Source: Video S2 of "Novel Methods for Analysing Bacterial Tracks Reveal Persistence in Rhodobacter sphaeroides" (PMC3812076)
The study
The authors film free-swimming bacteria (Rhodobacter sphaeroides and Escherichia coli), track many cells at once, and develop and test automated methods for dividing each track into swimming and reorientation phases.

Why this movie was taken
It shows the tracking step on raw footage of wildtype R. sphaeroides (strain WS8N; the same footage without tracks is Video S1). Cells are in homogeneous motility buffer in a tunnel slide, with no imposed chemical gradient, imaged by phase contrast away from both glass surfaces, so they can move in and out of focus. There is no fluorescent marker. The green lines are computed cell tracks, made by joining detected cell centroids between frames with a multitarget tracker (probability hypothesis density filter). Single panel. Footage was acquired at 50 frames per second, 640 x 480 pixels; the file appears to repeat frames, so its playback timing is uncertain. No clock or scale bar is visible in the frames supplied.

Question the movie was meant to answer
How do individual cells move over time, and how do the computed tracks compare with the cells visible in the footage?

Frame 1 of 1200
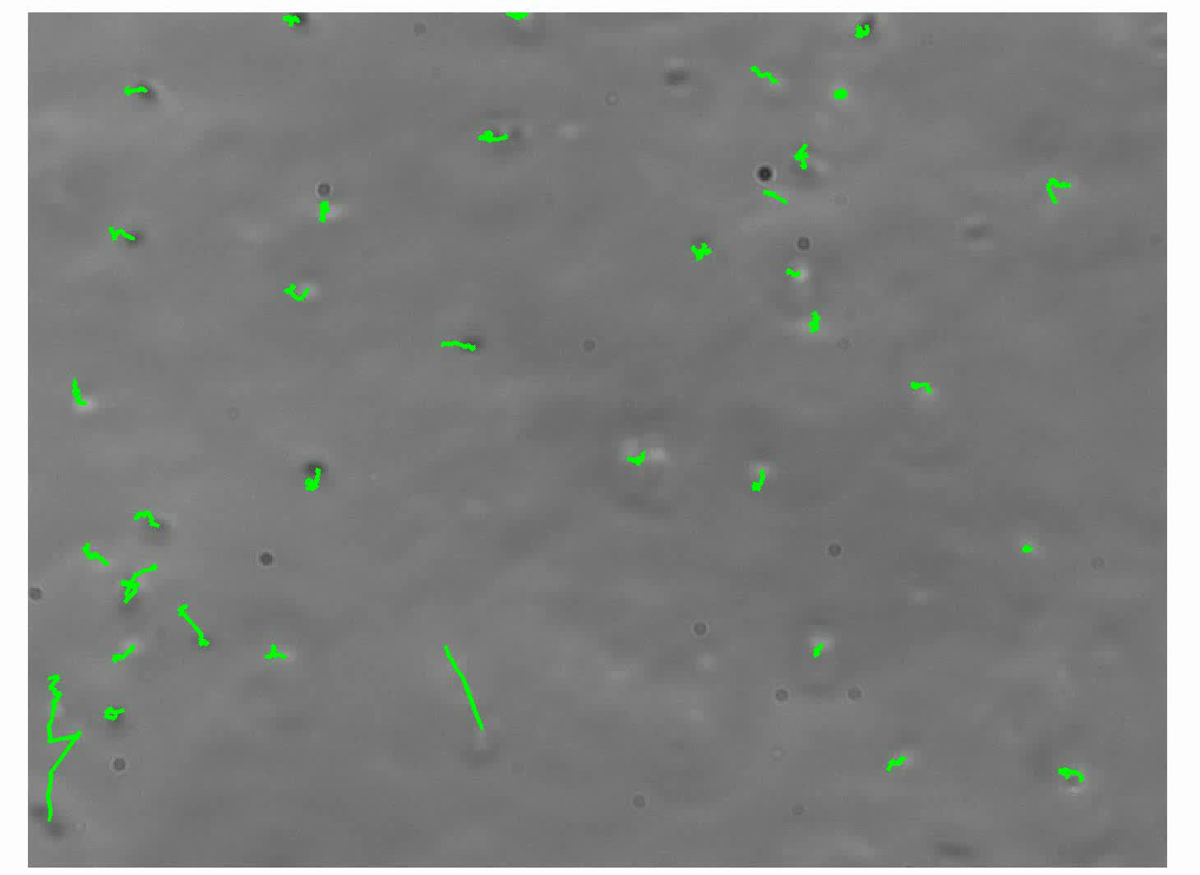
Each free-swimming *R. sphaeroides* cell is, from other work, pushed by a single flagellum whose motor runs on proton flow across the membrane and turns in one direction only. The cell reorients by stopping that motor: phosphorylated CheY6 binds it, the rotor locks, and the filament collapses into a coil. Brownian rotation turns the stalled body, but track analysis suggests that it is not enough, and that the filament re-forming at restart probably swings the cell as well [PMC9198570]. With no imposed gradient, the chemosensory pathway should have little to bias, so the movie probes spontaneous swimming and stopping, and whether linked centroids capture them.

At this moment the population looks mixed. Most of the roughly thirty-five tracked cells have short, kinked or knotted tracks, as expected of stopped or non-motile cells jostled by Brownian motion, though newly started tracks could also be short. One cell in the lower middle has a long, nearly straight track consistent with a run. Near the lower left edge, a long track turns sharply back; this may be reorientation or a false link between neighbours. Cells appear bright or dark, probably because they lie at different depths, and some faint ones are untracked. The small ringed dark spots also lack tracks and may be fixed debris. Speed and current motor state cannot be read from one frame.

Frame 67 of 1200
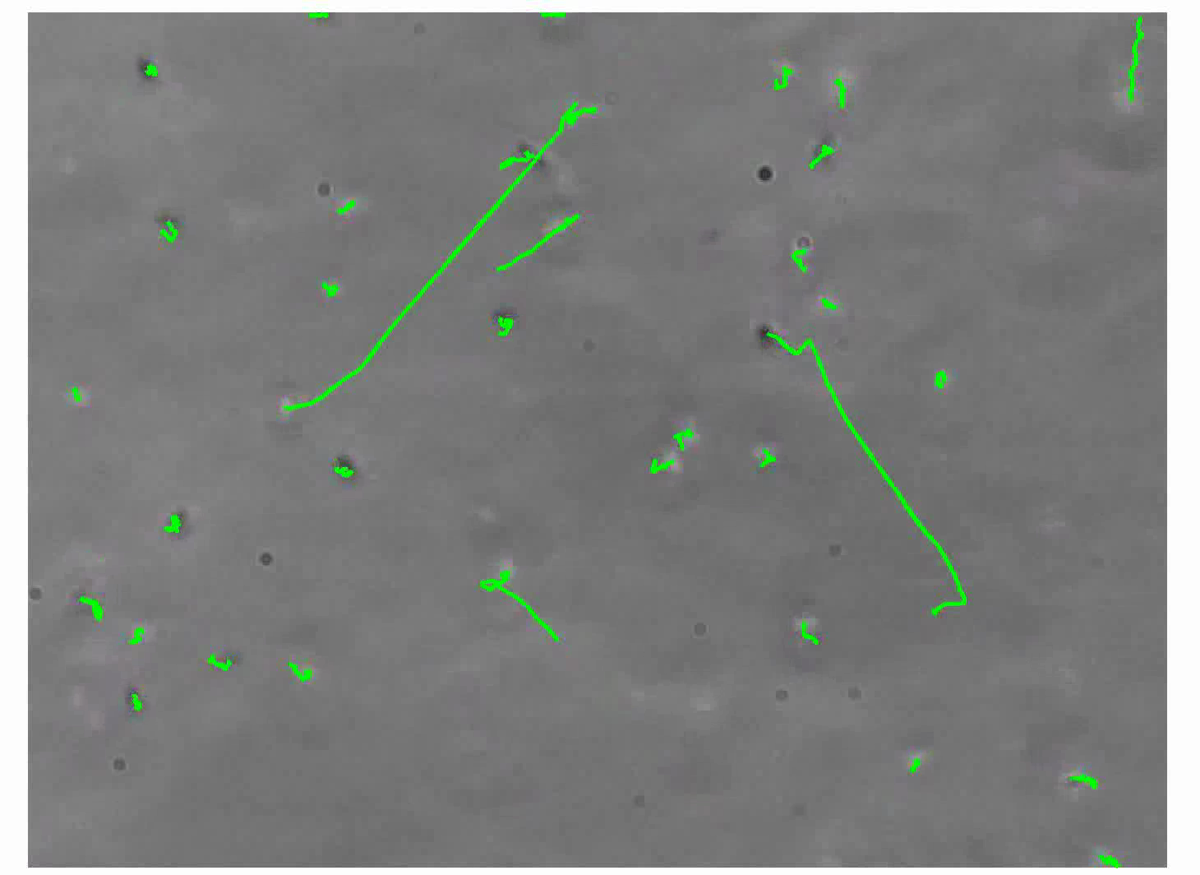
Free-swimming cells are switching between propulsion and pausing while most of the population jitters in place, probably non-motile or long-stopped and moved by Brownian forces. The straight runner from the last note swam on and left the field, confirming a run. Another cell swam in from the lower right, then stalled near the centre. Its long tail has shortened into a knot, as expected if the motor stopped and only diffusion remained.

One right-hand cell shows a fuller sequence. It moved in, lingered, turned sharply and ran toward mid-field, so its motor probably stopped and restarted with the body rotated. Its latest kink may be another brief stop, or a centroid error. The upper-left runner's path bends gently without a visible pause, probably from rotational diffusion during the run.

Tails drop old positions, so a short track on a persistent cell means little recent displacement. The central pair, first tracked as one cell, is now resolved as two. The ringed spots never moved, supporting debris.

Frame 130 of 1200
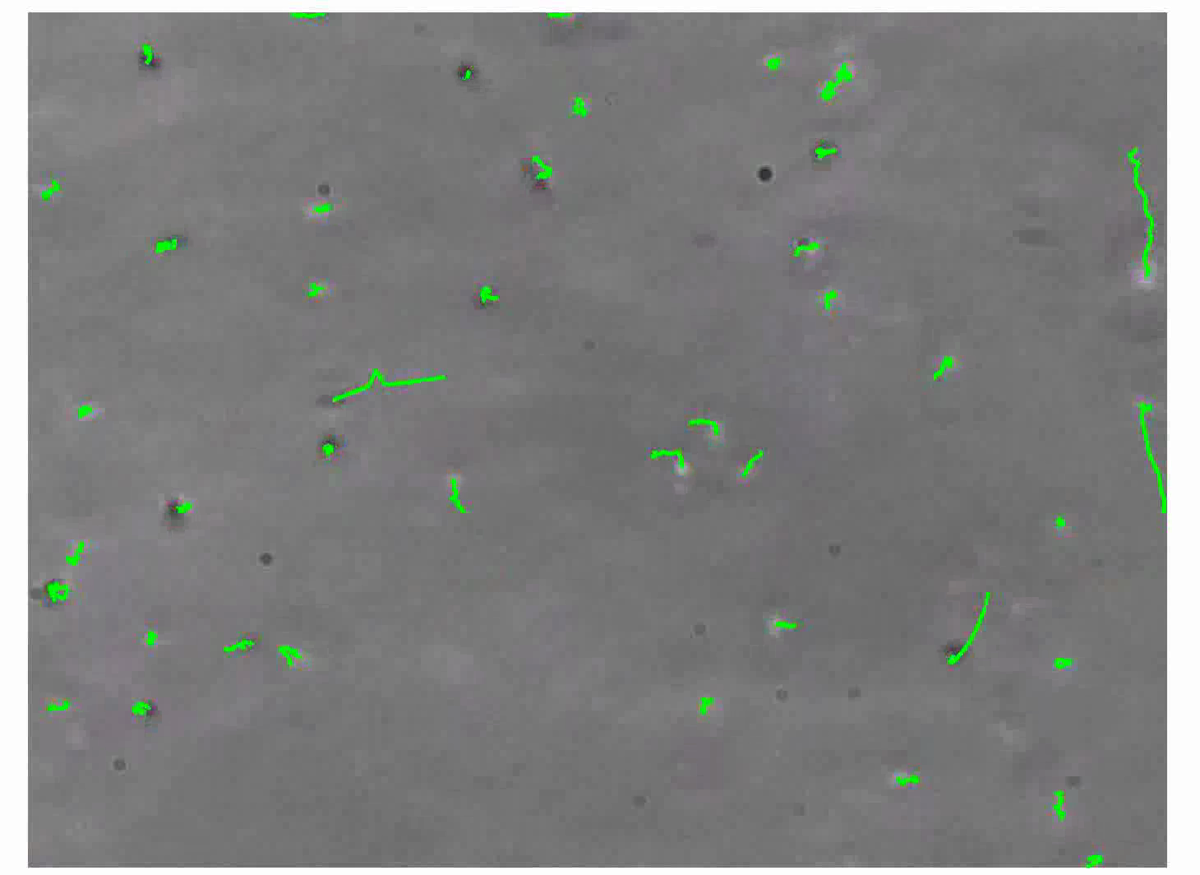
The cell that stalled near the centre now supports a reversible motor stop. It lingered in a knot for roughly half this interval, then its track ran off toward the upper left, as expected when the motor turns again and the coiled filament returns to its propulsive helix. The new heading lies only about 20° from the original one, so even a long stop need not reorient the cell much. The cell at the head of that run is barely visible, so some of the path may be extrapolated or mislinked.

Another swimmer, beside the earlier upper-left runner, turned back sharply and ran down and left past a stationary dark cell before its track ended. Runners whose tracks end mid-field probably swam out of focus, while new swimmers entered at the right. Most other cells still jitter in place.

Tracking also errs: in the central pair, one line briefly bridged both neighbours, probably an identity swap rather than a swim, before the pair separated again.

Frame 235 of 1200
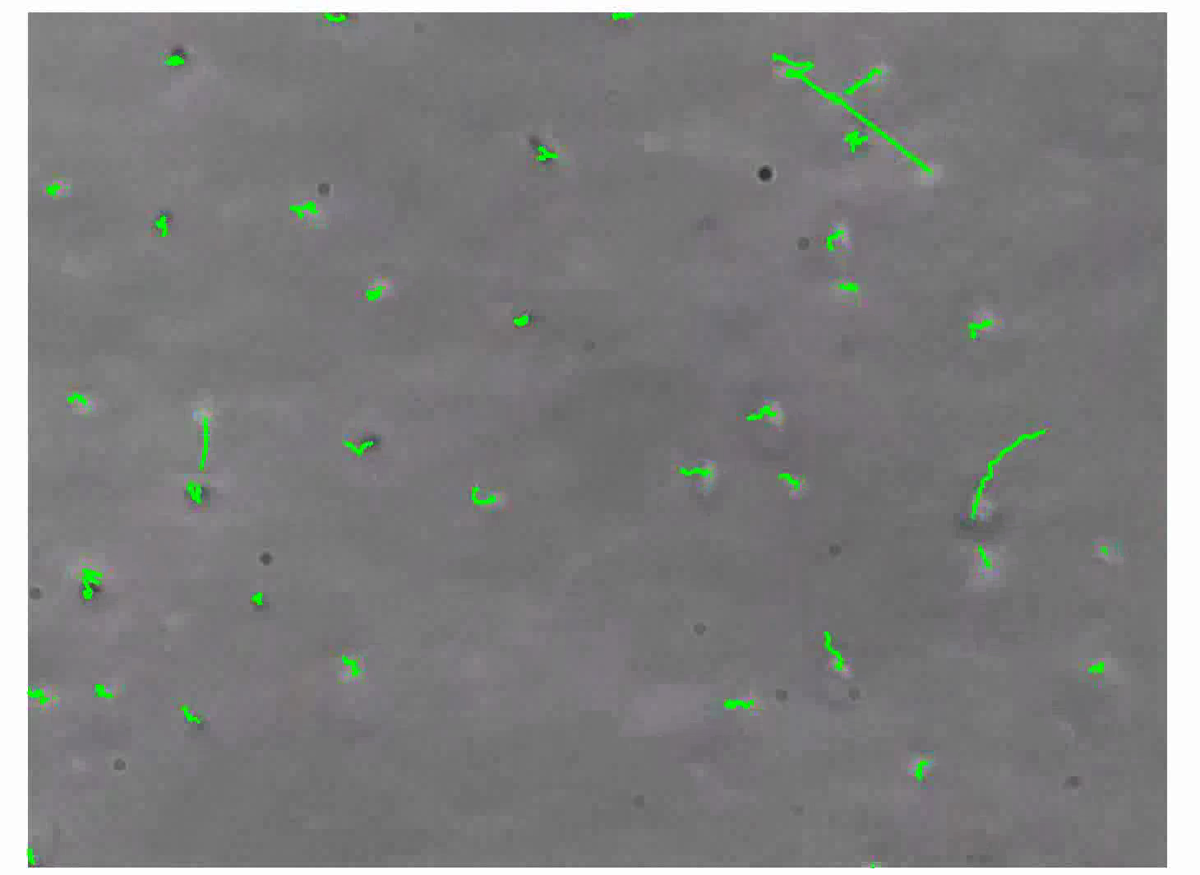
Motor stops keep interrupting the runs, and two cells now show large reorientations. The dark swimmer at lower right halted at the end of its curved run, backed up slightly, then sped off on a very different heading toward the right edge. On the left, a bright cell ran down and right, paused for only about ten frames beside a dark neighbour, then turned back upward, a turn of roughly 150°. The tracker missed its approach and its stop, and picked it up only after the turn. Both motors probably stopped, and the bodies swung round before or as thrust returned.

Another dark cell crossed the upper field in a gently curved run without a visible pause. The bright cell near the right edge nearly stalled, resumed and turned inward, then advanced four to five times more slowly than that runner along a wiggly path. Its persistence suggests weak propulsion, and its changing halo suggests movement in depth.

Many jittering cells also shifted in the same direction while debris stayed fixed, so slow fluid drift probably adds to Brownian motion. The straight track starting from an upper-right jittering cell may be a run or a false link to a passing swimmer.

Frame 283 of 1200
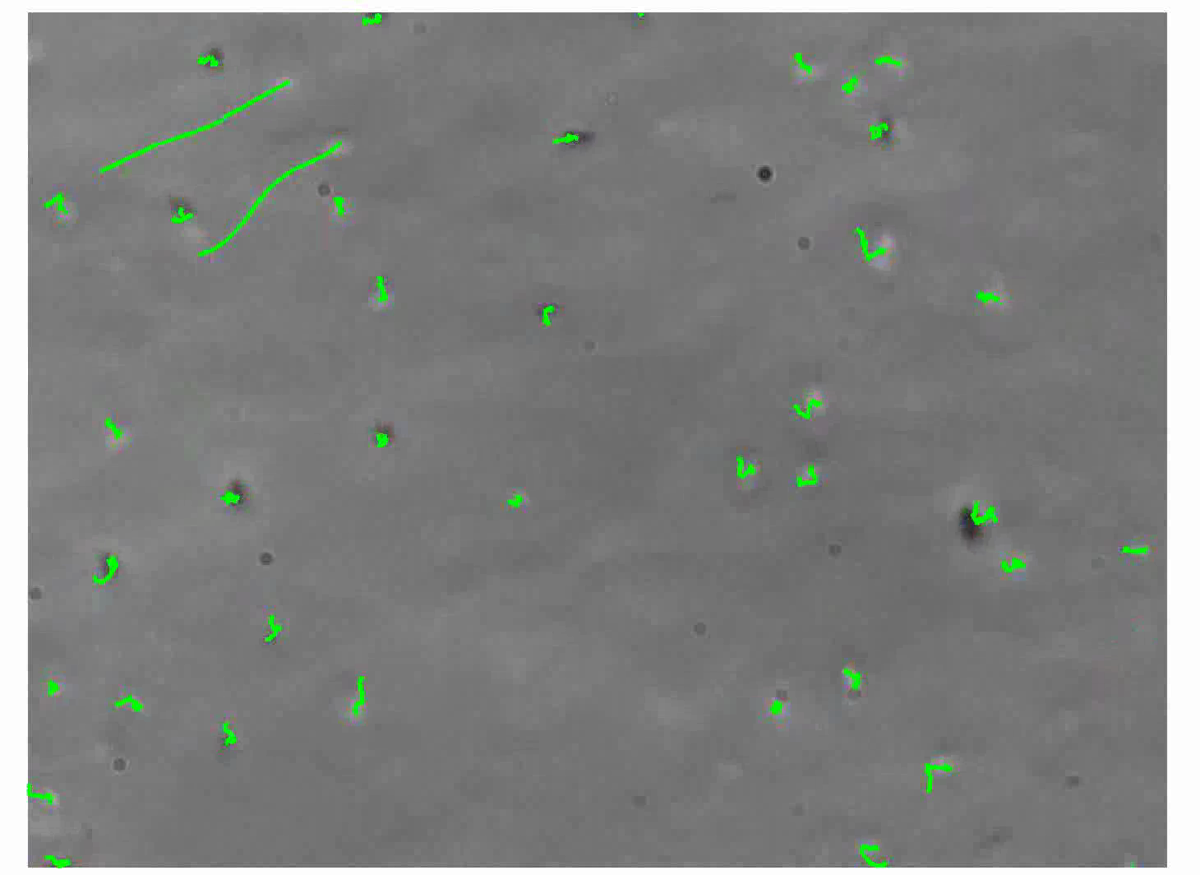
Propulsion is switching off in some cells while others run through the focal layer. The upper-right track left open in the last note was a real run: a visible cell followed its gentle bends off the right side. The jittering cell where it began stayed behind, so that first link was probably false.

On the left, the bright cell that had turned upward kept running only briefly, stopped abruptly and lingered for most of this interval, as expected of a motor stop. It is no longer tracked there, so whether it restarted or left focus is unclear. The slow right-hand swimmer has also stalled; its change from bright to dark probably reflects movement in depth.

Two swimmers then appeared mid-field at upper left, probably from another depth, and ran on similar headings. Both curve smoothly without a visible pause, consistent with rotational diffusion under continuous thrust. Meanwhile most jittering cells shifted rightward together past fixed debris, strengthening the case for fluid drift.

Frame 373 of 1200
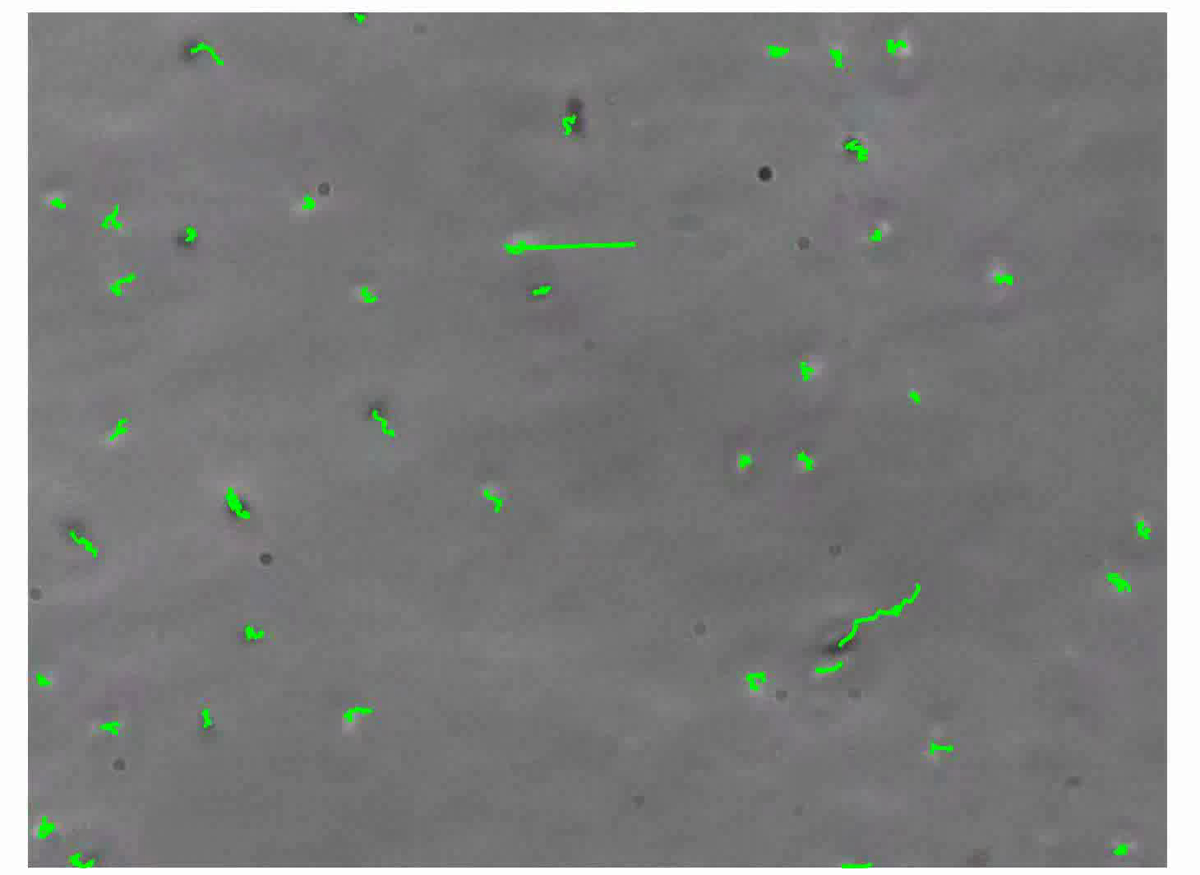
Motor stops now produce a near-reversal of heading. Of the two upper-left runners, the leading cell was lost, probably out of focus. The other lingered for about thirty frames and slipped back slightly, then ran back toward lower left along a bent path and halted near the left edge, where it now jitters. Since this species' motor does not reverse, the body must have swung round during the stop or as the filament re-formed at restart, though an identity swap with another swimmer is possible.

Another cell crossed about a third of the field leftward on a nearly straight run, then stalled near mid-field. The start of its track touches a jittering cell that stayed behind, so that link may be false.

The slow right-hand swimmer resumed its wiggly movement, faded until tracking failed, then returned dark and gained a new track. Moving in depth thus splits one cell's history in two.

Jittering cells now shift mainly left past fixed debris, so the fluid drift is not steady.

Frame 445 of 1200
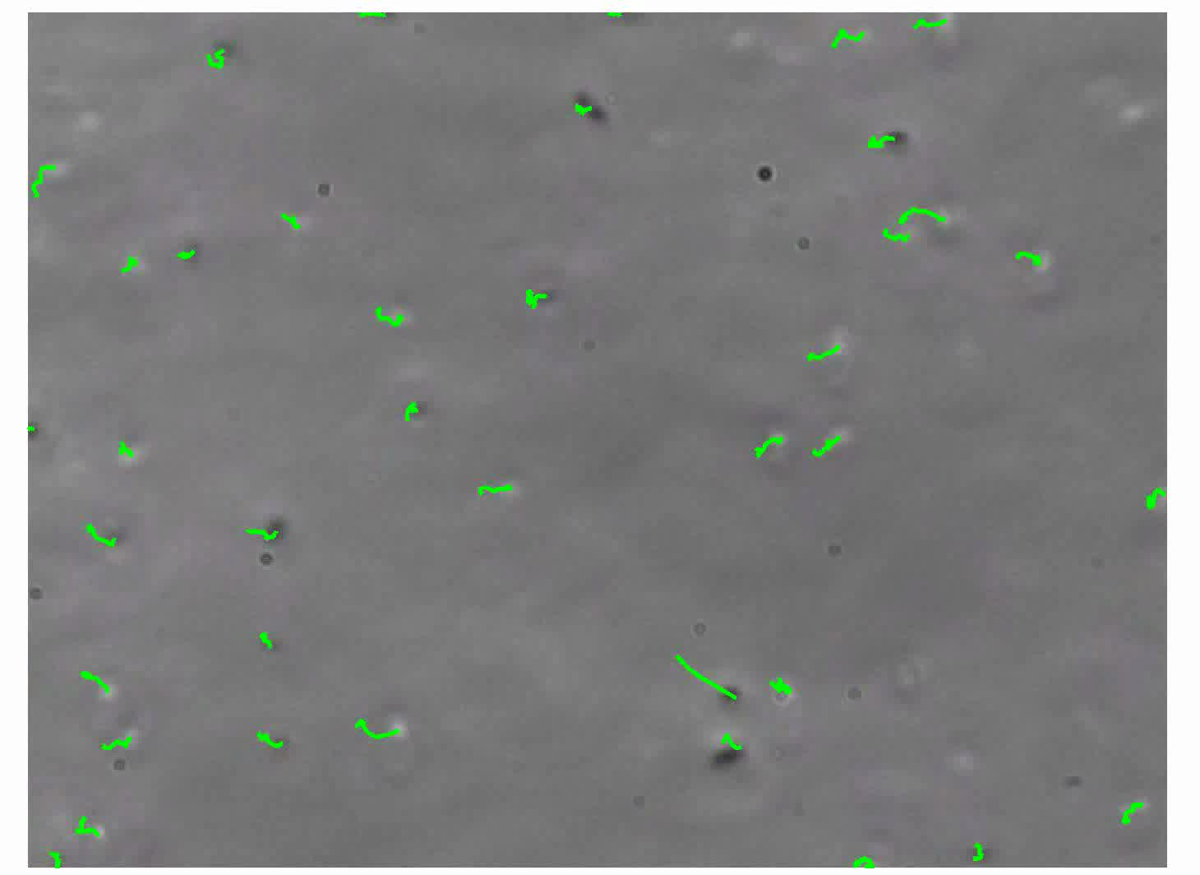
Motor stopping and restarting explains the fastest new reorientation. A cell ran up from the lower edge on a gently curved path, then stopped abruptly below mid-field and hooked back slightly, as expected once thrust ends and drift and Brownian forces take over. After a pause of only about a dozen frames a dark cell sped off toward lower right, a turn of roughly 145°. The track does not bridge the two runs, but a faint, darkening cell lies between them at the right spacing, so it is very probably one cell that changed depth as it restarted. A second runner crossed the lower right corner and left at the edge without a visible pause.

The slow, wiggly swimmer kept creeping, passed under a jittering bright cell, lingered there and then moved on. The tracker failed at this close approach: the swimmer's old track passed to a bright cell beside it, and a later line bridged the swimmer and the jittering cell.

Most jittering cells now shift rightward past fixed debris, so the fluid drift has reversed again.

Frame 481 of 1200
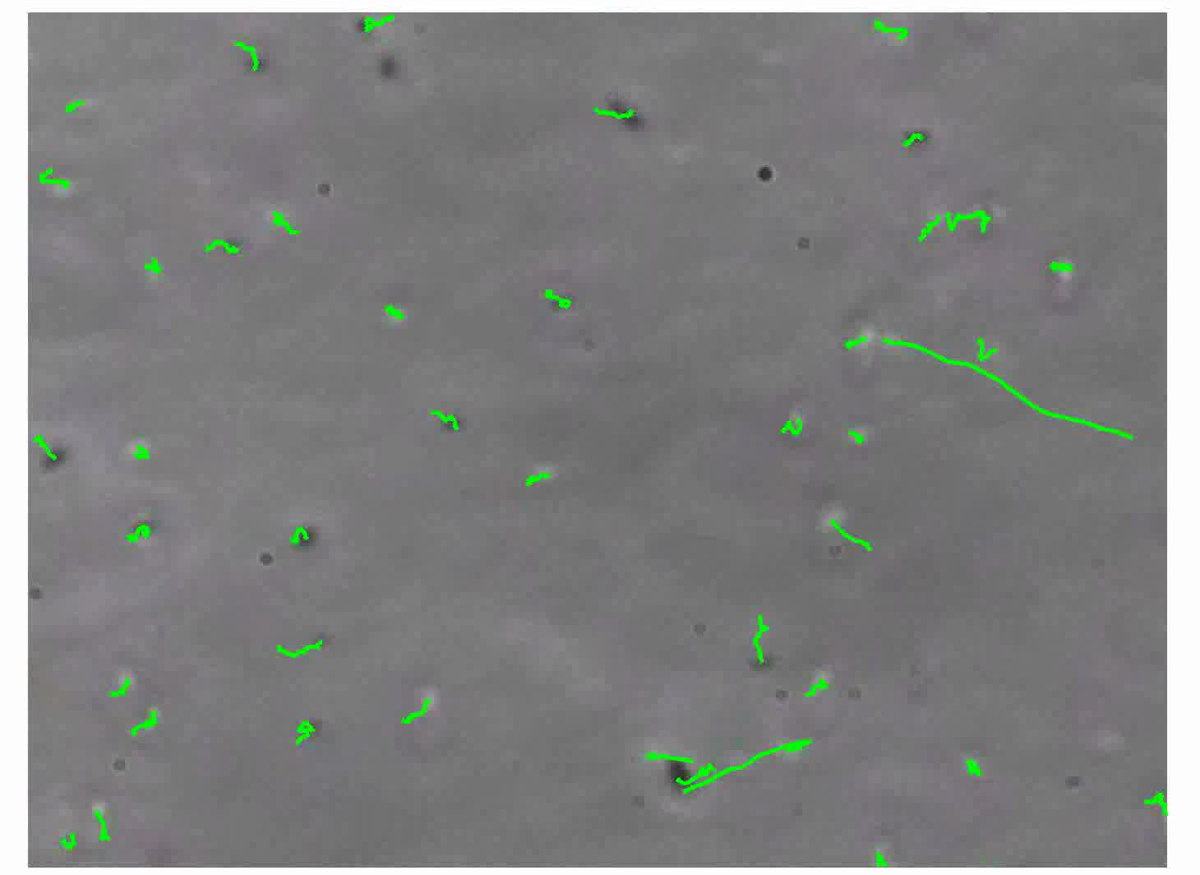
One dark cell now shows a complete stop-and-turn. The runner that had just sped toward lower right lingered for about a dozen frames at the end of its path, then shot off at roughly a right angle, steeply upward. Its motor probably stopped and the body swung round by the time thrust returned. The second run was short: the cell stalled again, and has just begun to move back down at roughly half its run speed or more. That is far faster than the rightward drift of the jittering cells, so thrust has probably returned once more. The tracker lost this cell after its second run and began a new track on it, splitting one history into two.

Meanwhile, a bright cell entered near the right edge and swam leftward on a gently bending path without a visible pause, as rotational diffusion under steady thrust would produce. Another bright cell has appeared below it and begun moving up and left, probably from another depth. By the slow, wiggly swimmer, a straight track now ends at a bright cell to its right; this may be a passing swimmer, but the crowded lines make identities there unreliable.

